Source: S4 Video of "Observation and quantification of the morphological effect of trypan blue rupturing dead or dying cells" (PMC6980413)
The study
The authors film immune cells in a counting chamber while a viability dye diffuses in, and compare the appearance of cells in trypan blue with that in propidium iodide (PI), a dye that stains the nuclei of membrane-compromised dead cells.

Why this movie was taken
It is the PI recording, made the same way as the trypan blue ones. Jurkat cells (human T lymphocyte line) were kept at 4°C for 1 day, so the sample can hold live and dead or dying cells. They were loaded into a chamber with one hole taped shut; dye (about 10 µl in the trypan blue protocol) was placed on the open hole to diffuse in slowly. Bright field, colour camera, Cellometer AutoM10, 10X; PI fluorescence is not recorded. Left: the field, with a clock (h:min:s). The red circle marks cells enlarged at right; its position and size differ between first and last frames. About 10 min is shown in about 30 s. No scale bar.

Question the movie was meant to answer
Does the size, shape or outline of the cells change during exposure to PI, and if so, when and in which cells?

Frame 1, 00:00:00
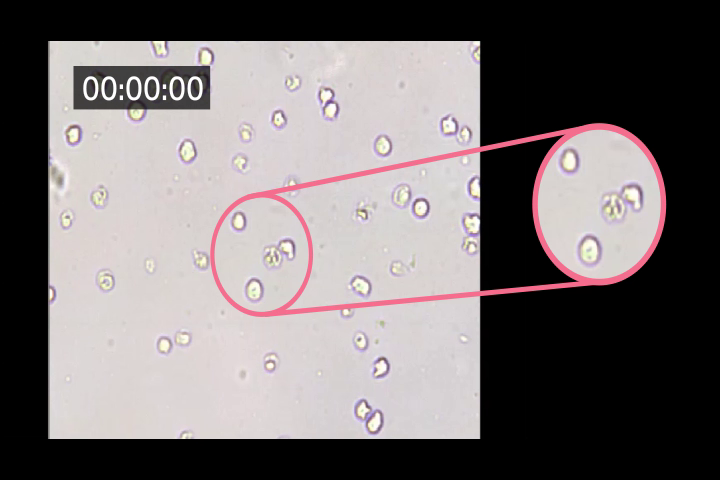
These are Jurkat T cells, which in suspension are kept roughly round by their actin cortex and plasma membrane, while ATP-driven ion pumps hold their volume steady. One day at 4°C slows those pumps and stresses the cytoskeleton, so some cells have probably lost volume control or membrane integrity. An intact membrane excludes PI; in a leaky cell PI enters and binds DNA and RNA. With no fluorescence recorded, the movie cannot show who takes it up. It asks instead whether cell bodies swell, shrink or lose their outline as PI diffuses in, as a comparison for trypan blue, which also binds proteins.

The population is already mixed at time zero. Many cells are bright and sharply rimmed, as expected of a dense, refractile cytoplasm, and some of these are smooth ovals, including two of the four enlarged cells. Others are fainter and granular, suggesting diluted or disorganised contents and probably dying or dead cells. Among the enlarged cells, one is lobed and granular, perhaps blebbing or fragmenting, and touches a bright, hooked neighbour with a protrusion. These irregular shapes precede any visible response, so they reflect storage or handling more likely than PI. Shape alone cannot settle viability, since a refractile cell may still be leaky. These outlines are the baseline.

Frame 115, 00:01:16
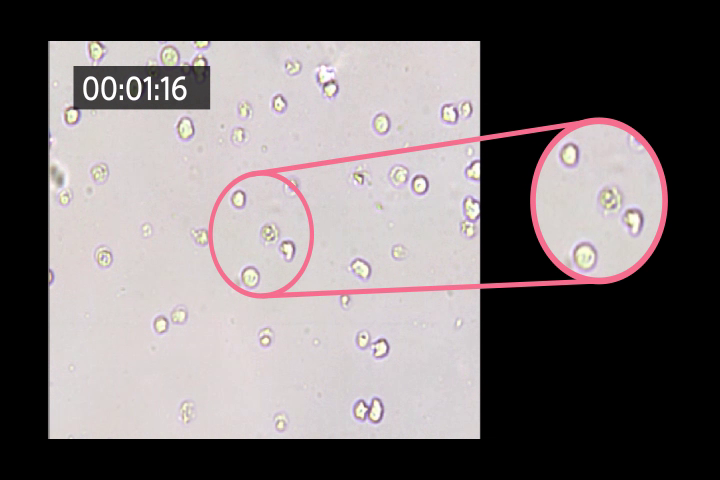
The cells are mainly being carried passively by the fluid, with no population-wide swelling or collapse so far. Most drift the same way but by unequal amounts, and some barely move, perhaps because they rest on the chamber floor or stick to it. Slow flow from loading or dye addition could explain this better than crawling.

The hooked cell is one of those held in place: it turns slightly but does not travel, while its granular neighbour is carried past it until a gap opens, so they were two loosely touching cells. It keeps its protrusion, as a stiff or already damaged cortex might. The lower oval cell also hardly moves until about 00:00:50, then comes loose and looks rounder, with a paler, more textured interior; release and tilting explain that as well as early water entry would. The granular cell gradually looks less lobed without enlarging. The upper smooth cell keeps its sharp rim. In the pair near the top, one cell turns ragged and bright as it drifts onto a pale smudge that was there beforehand, so rupture cannot be claimed. PI entry remains invisible here.

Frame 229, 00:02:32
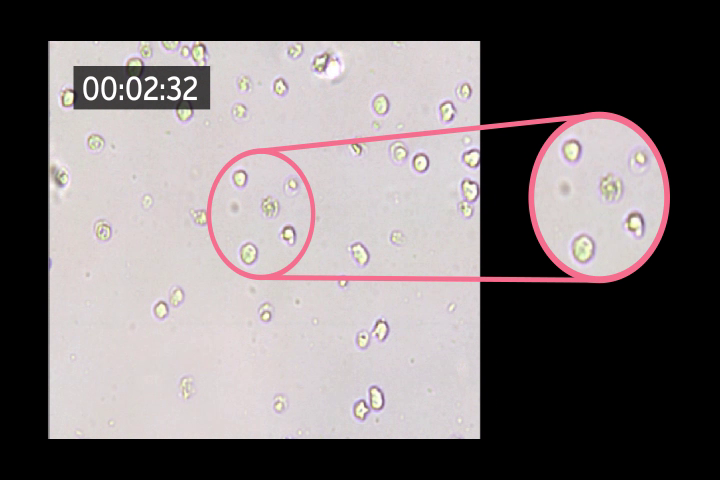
The cells still show no shared swelling or shrinkage; passive transport dominates, with some cells held in place. The hooked cell comes loose at about 00:01:25 and joins the drift, so its hold on the floor was weak and reversible. A blurred particle overtakes the enlarged cells, probably at a depth where flow is faster, while a small dense cell with a pale lobe stays put and enters the enlarged group as the others drift past. It may be stuck to the floor. In the pair near the bottom, one cell slides along its neighbour, which barely moves and was already spiky.

The upper smooth cell keeps its body and sharp rim, and the hooked cell keeps its protrusion, now compact. The lower oval is grainier but no larger. The granular cell is uneven again, so its earlier look was probably tumbling or focus rather than water entry. Near the top, the brightened cell gets its dark rim back as it leaves the smudge, and its partner turns bright in the same place. The brightness belongs to that spot in the light path, and the first cell did not rupture. None of this identifies which cells admit PI.

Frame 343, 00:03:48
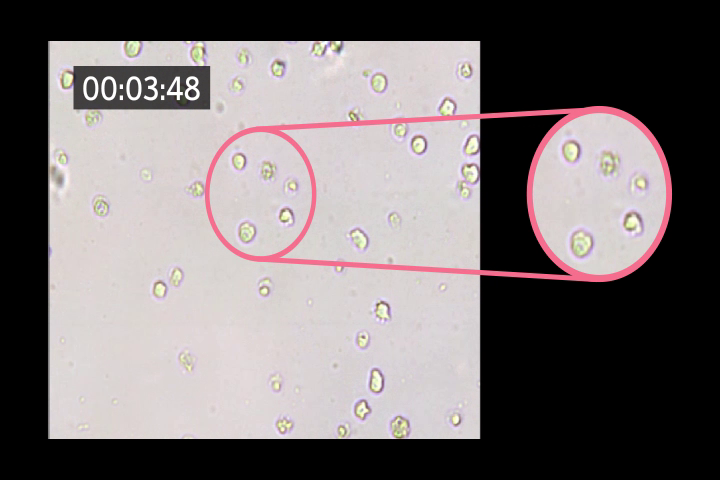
The Jurkat cells still show no collective swelling or shrinkage; flow carries them at unequal speeds. The granular cell travels up to twice as far as its refractile neighbours and passes the small dense cell, which stays put, supporting adhesion to the floor. Perhaps the granular cell rides higher in the chamber because it has lost dense contents, though depth alone would explain its speed.

The interiors of the refractile cells have been dimming evenly since the start, in the stuck star-shaped cell near the bottom as much as in drifting ones, while the medium stays equally bright. A slow focus change fits this better than loss of contents in every cell. The lower oval's edge becomes lumpier and curved lines appear inside it, and the hooked cell's protrusion shortens, both possibly from rotation or focus. Near the top, the second cell also regains its outline as it leaves the smudge.

The clearest shape change is in the notched drifting cell to the lower right. Its notch turns to its upstream side and, within about 20 s, appears as a row of small projections, which it keeps. Blebbing or cortical contraction is possible, but rotation of existing horns into view fits the continuous turn. Outline changes remain confined to individual cells and cannot be tied to PI entry.

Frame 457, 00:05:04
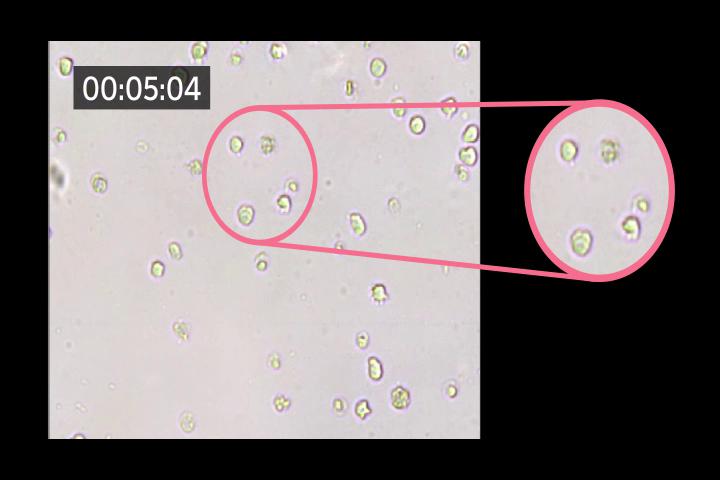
About five minutes in, the Jurkat cells still neither swell nor shrink together, so any PI reaching them has not visibly upset volume control across the population. Flow still carries them at unequal speeds. The star-shaped cell near the bottom and a small cell above it stay put, as does the small dense cell in the enlarged group. A smooth cell near the top, which had been drifting, stops at about 00:04:35 while its neighbours move on, so it has probably just settled or stuck to the floor. The hooked cell drifts up to the dense cell's pale lobe and nearly touches it; this is passive contact.

Several pale, granular cells again outrun the smooth cells, but one pale cell is slow and a large, well-defined lobed cell is fast. That weakens the earlier link to lost contents and favours depth.

The upper smooth cell keeps its body size but from about 00:04:45 carries a tiny bright nub on its upstream edge, a small bleb or a bump turned into view. The notched, spiky cell keeps its pointed corner and its small projections almost unchanged, so the earlier change was not the start of progressive blebbing.

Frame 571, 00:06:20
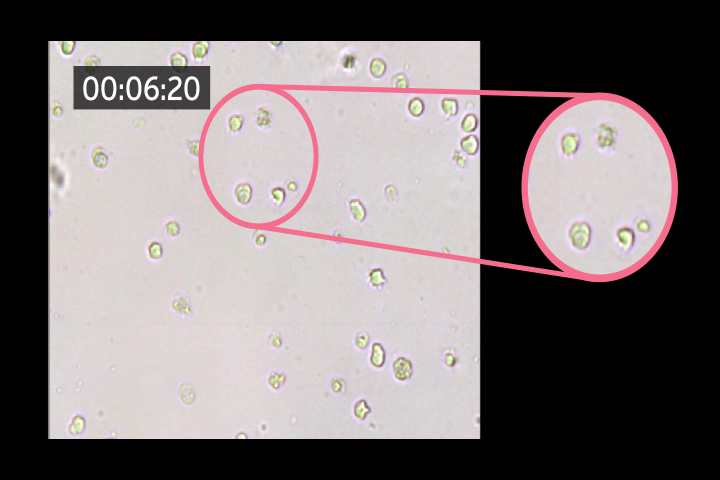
The Jurkat population still shows no shared swelling or shrinkage at just over six minutes, so volume control has not visibly failed as PI spreads.

The main new change is in the upper smooth cell: from about 00:05:50 a small shoulder appears on its downstream edge and persists, while the tiny nub on its opposite edge remains, with little change in body size. The shoulder could be a small bleb, where membrane bulges from a weakened cortex, or a pre-existing bump turned into view.

The hooked cell lags, moving about a third as far along the flow as the lower oval and slipping sideways past the fixed dense cell. Floor friction or weak adhesion probably slows it. Its notch opens into a crescent, again possibly by rotation. The dense cell's pale lobe becomes harder to see, through focus change or real loss.

The granular cell remains ragged without enlarging. The drifting notched cell still shows the same pointed corner and small projections, while the star-shaped cell stays fixed. These individual changes cannot be attributed to PI.

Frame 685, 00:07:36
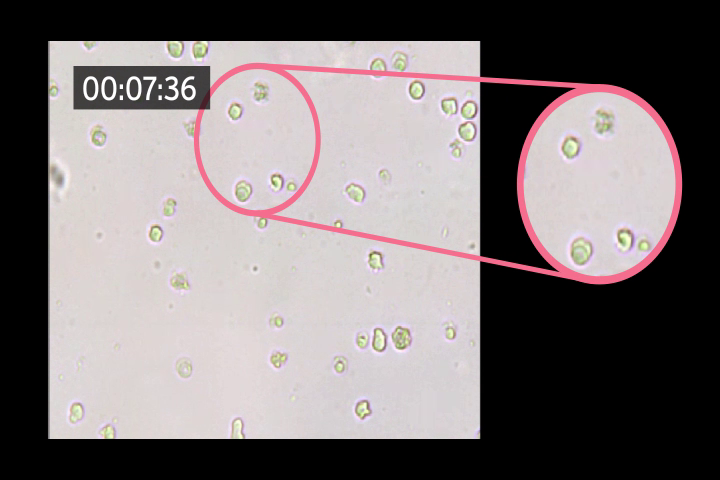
At seven and a half minutes the Jurkat cells still neither swell nor collapse together, so PI exposure has produced no visible population-wide loss of volume control.

The clearest change is in motion. The lower oval, which recently outran the hooked cell, stops at about 00:06:25 and stays there, while the hooked cell keeps drifting past the fixed dense cell. The oval has probably settled or stuck to the floor, as it seemed to be in the first minute. Its interior shows curved, fold-like boundaries but its body does not enlarge.

The upper smooth cell's shoulder moves round to its side and the nub on its opposite edge moves round in the same sense. Both bumps turning together points to rotation of the whole cell, and neither grows, which argues against progressive blebbing. The granular cell remains ragged and still travels about twice as far as that cell.

Near the bottom, the large lobed cell catches up beside an elongated cell without visibly changing size, while their small neighbour stays put. To the right of the enlarged group, an elongated drifting cell looks shorter and broader by the end, probably through tumbling, though cortical rounding is possible.

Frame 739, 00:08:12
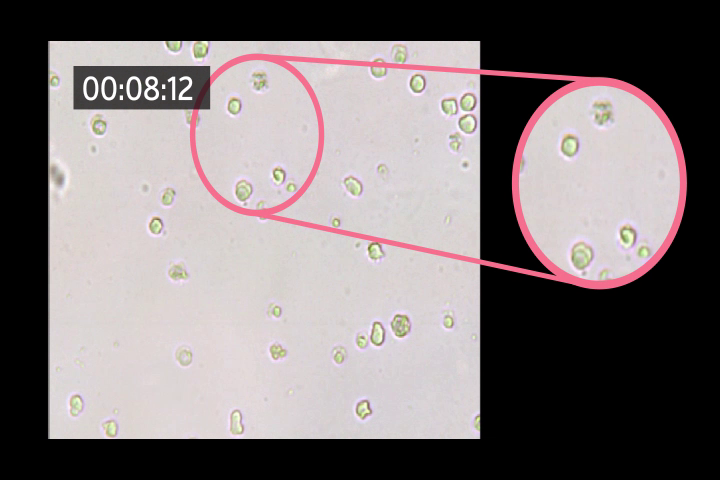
The Jurkat cells still show no shared swelling, shrinkage or loss of outline at just over eight minutes, so nothing here suggests that PI disturbs volume control across the population.

The lower oval stays put throughout, supporting settling or adhesion. It keeps its size and its curved internal boundaries, which look more like a stable fold or compartment edge than ongoing water entry. The upper smooth cell stays sharply rimmed and its bump is hard to make out, further evidence against a growing bleb. The hooked cell drifts past the fixed dense cell as its notch narrows to a comma shape, reversing the earlier opening and favouring rotation over lasting remodelling. The granular cell stays ragged without enlarging.

Near the bottom, the large lobed cell now passes the elongated one, about twice as fast, without deforming or sticking. The elongated cell's upper end looks more tapered, possibly by tilting. A small cell drifts into the enlarged group from below.

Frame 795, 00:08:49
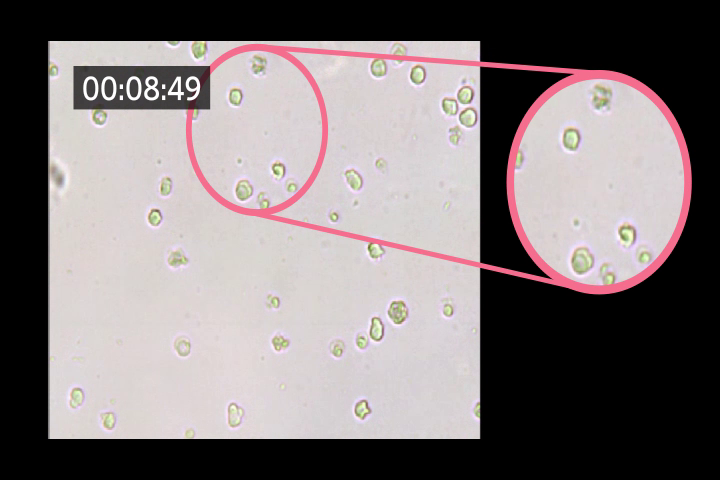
The Jurkat cells still keep their volumes and outlines as a population, now close to nine minutes into the recording. The lower oval remains fixed, with the same size and internal boundary. A small dark particle enters from below it, crosses its body and emerges above. Because it was outside the cell beforehand, this is probably debris passing at another depth rather than a vesicle being shed or a nucleus condensing.

The notched, spiky cell stops drifting at about 00:08:20 and holds its place, with its pointed corner and projections unchanged. Like the oval and the smooth cell near the top, it has probably settled or stuck.

The upper smooth cell stays sharply rimmed, and the faster granular cell stays ragged without enlarging. The hooked cell creeps on with its notch intact. The small cell arriving from below is a dense body with a pale cap, a form it has had since the recording began, so it is two joined cells or a cell with a large, old bleb, not a new response.

Near the bottom, a pin-shaped drifting cell now looks broader, with a side bulge that has shifted from its base to its flank. Cortical bulging is possible, but rotation explains it equally well, and nothing links it to PI entry.

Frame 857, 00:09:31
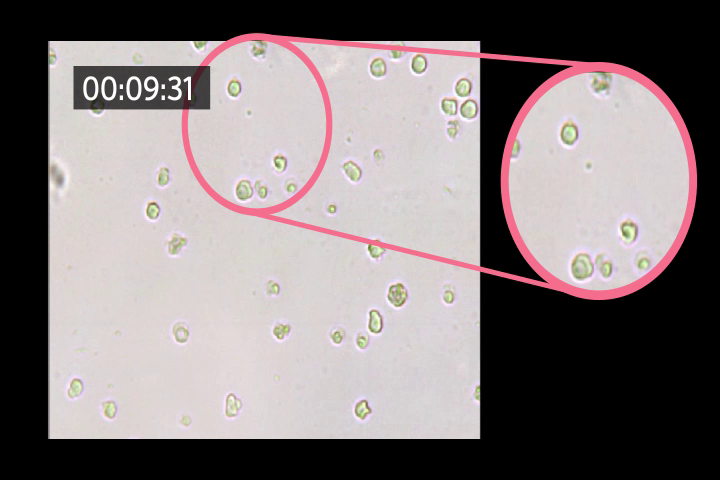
The Jurkat cells still show no shared swelling, shrinkage or loss of outline at nine and a half minutes, so volume control appears intact at the population level, although PI uptake by individual cells remains unseen.

The small particle is swept on downstream of the lower oval, about three times as fast as the granular cell, while the oval stays fixed with its internal boundary unchanged. This supports passing debris rather than a shed vesicle. The small two-part cell drifts alongside the oval with its dense and pale parts still together, so they are probably joined, as in a cell with a large bleb or two adhering cells. The fixed dense cell again shows a pale rounded part, so its earlier fading was more likely focus or tilt than real loss. The notched cell stays where it stopped.

The upper smooth cell shows a tiny bump on its downstream edge without growing. Near the bottom, the pin-shaped cell keeps its side bulge, now set off by a clearer groove, from cortical bulging or rotation, with no demonstrable link to PI.

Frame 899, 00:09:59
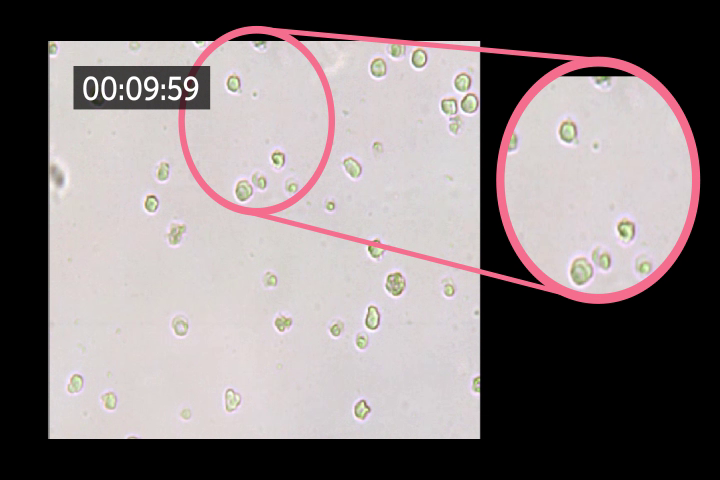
The Jurkat cells reach the end of the ten minutes without any shared swelling or loss of outline. Their dark rims have softened and drawn in slightly since the start and their interiors are now no brighter than the medium, but the stuck star-shaped cell and the drifting cells changed alike, so slow focus drift is the likelier cause than shrinkage or leakage.

The lower oval and the notched cell stay fixed, the oval with its size and internal boundary unchanged, and the hooked cell creeps on with its notch intact. The upper smooth cell keeps its sharp rim and tiny bump; a faint nub at its upstream edge could be debris or a small bleb, but its body does not enlarge. The two-part cell slides past the oval with its dense and pale parts together. The small particle runs on with the flow. The granular cell is carried out of the field, still ragged, so its fate is unknown.

Irregular shapes were present from the start, and later changes were individual, mostly explicable by rotation. PI therefore produced no visible general change in morphology, although without fluorescence the movie cannot show which cells were dead or when dye reached them.

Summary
Intact Jurkat cells hold their volume with ion pumps and their shape with a cortex beneath the plasma membrane. PI enters only when that membrane leaks, then binds nucleic acids. After a day at 4°C the population is mixed at 00:00:00: smooth refractile cells sit beside granular, notched and lobed ones. Over ten minutes, flow carries most cells the same way at unequal speeds. Some stay fixed throughout, including the star-shaped cell and the small dense cell. Others hold and let go: the lower oval barely moves for about 50 s, drifts, then stops for good at about 00:06:25; the hooked cell stays put until about 00:01:25.

The cells do not swell or lose their outline together. Interiors of refractile cells dim steadily and their rims soften and draw in slightly (roughly 5 to 15% in apparent radius), alike in fixed and drifting cells and against an unchanged background. Focus drift is the likeliest cause; a slight real shrinkage cannot be excluded. The enlarged smooth cell shows a tiny nub from about 00:04:45 and a shoulder from about 00:05:50, which move round together as it rotates. The notched cell shows a row of small projections by 00:03:00 and keeps them. Two cells near the top turn bright one after the other over the same fixed smudge and recover their outlines, so they did not rupture.

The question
The movie answers the question partly. In cells that can be followed, PI exposure brings no swelling and no loss of outline: compare the upper smooth cell and the lower oval at 00:00:00, 00:03:48, 00:06:20 and 00:09:59, and the granular cell, which stays ragged until it leaves. In the companion trypan blue recording, pale cells of similar look fill with dye over minutes and turn into smooth, diffuse discs; nothing here does that. Individual shapes do change: the lower oval becomes lumpier and internally folded, the notch becomes a row of projections, the hooked cell opens and narrows. These changes have no common onset and mostly fit rotation. Without recorded fluorescence, an untreated control or a known dye arrival time, the movie cannot show which cells took up PI, nor exclude subtle volume changes.

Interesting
1. Drifting cells stop one by one: a smooth cell near the top at about 00:04:35, the lower oval at about 00:06:25 and the notched cell at about 00:08:20. Settling or membrane stickiness could do this. I am confident of the arrests, not their cause. Test with coated and uncoated chambers, depth imaging and annexin V.

2. The lower oval looks smooth at first but later shows a persistent curved internal boundary. It could be a membrane fold, a vacuole or a nuclear edge, or become visible through a focus change. A dye-excluding cell in the trypan blue recording dims and gains a similar boundary, so it need not involve PI. Confidence is high that the appearance changed, low that the structure did. Test with z-stacks plus membrane and DNA dyes.

3. The notched cell's outline changes within about 20 s, as its notch turns to its upstream side, then stays nearly constant for over five minutes. Rotation bringing existing horns into view fits this best; cortical contraction or blebbing would be expected to go on changing. Confidence in remodelling is low. Test by immobilising cells, imaging F-actin and PI together, and blocking myosin II, with a dye-free control.

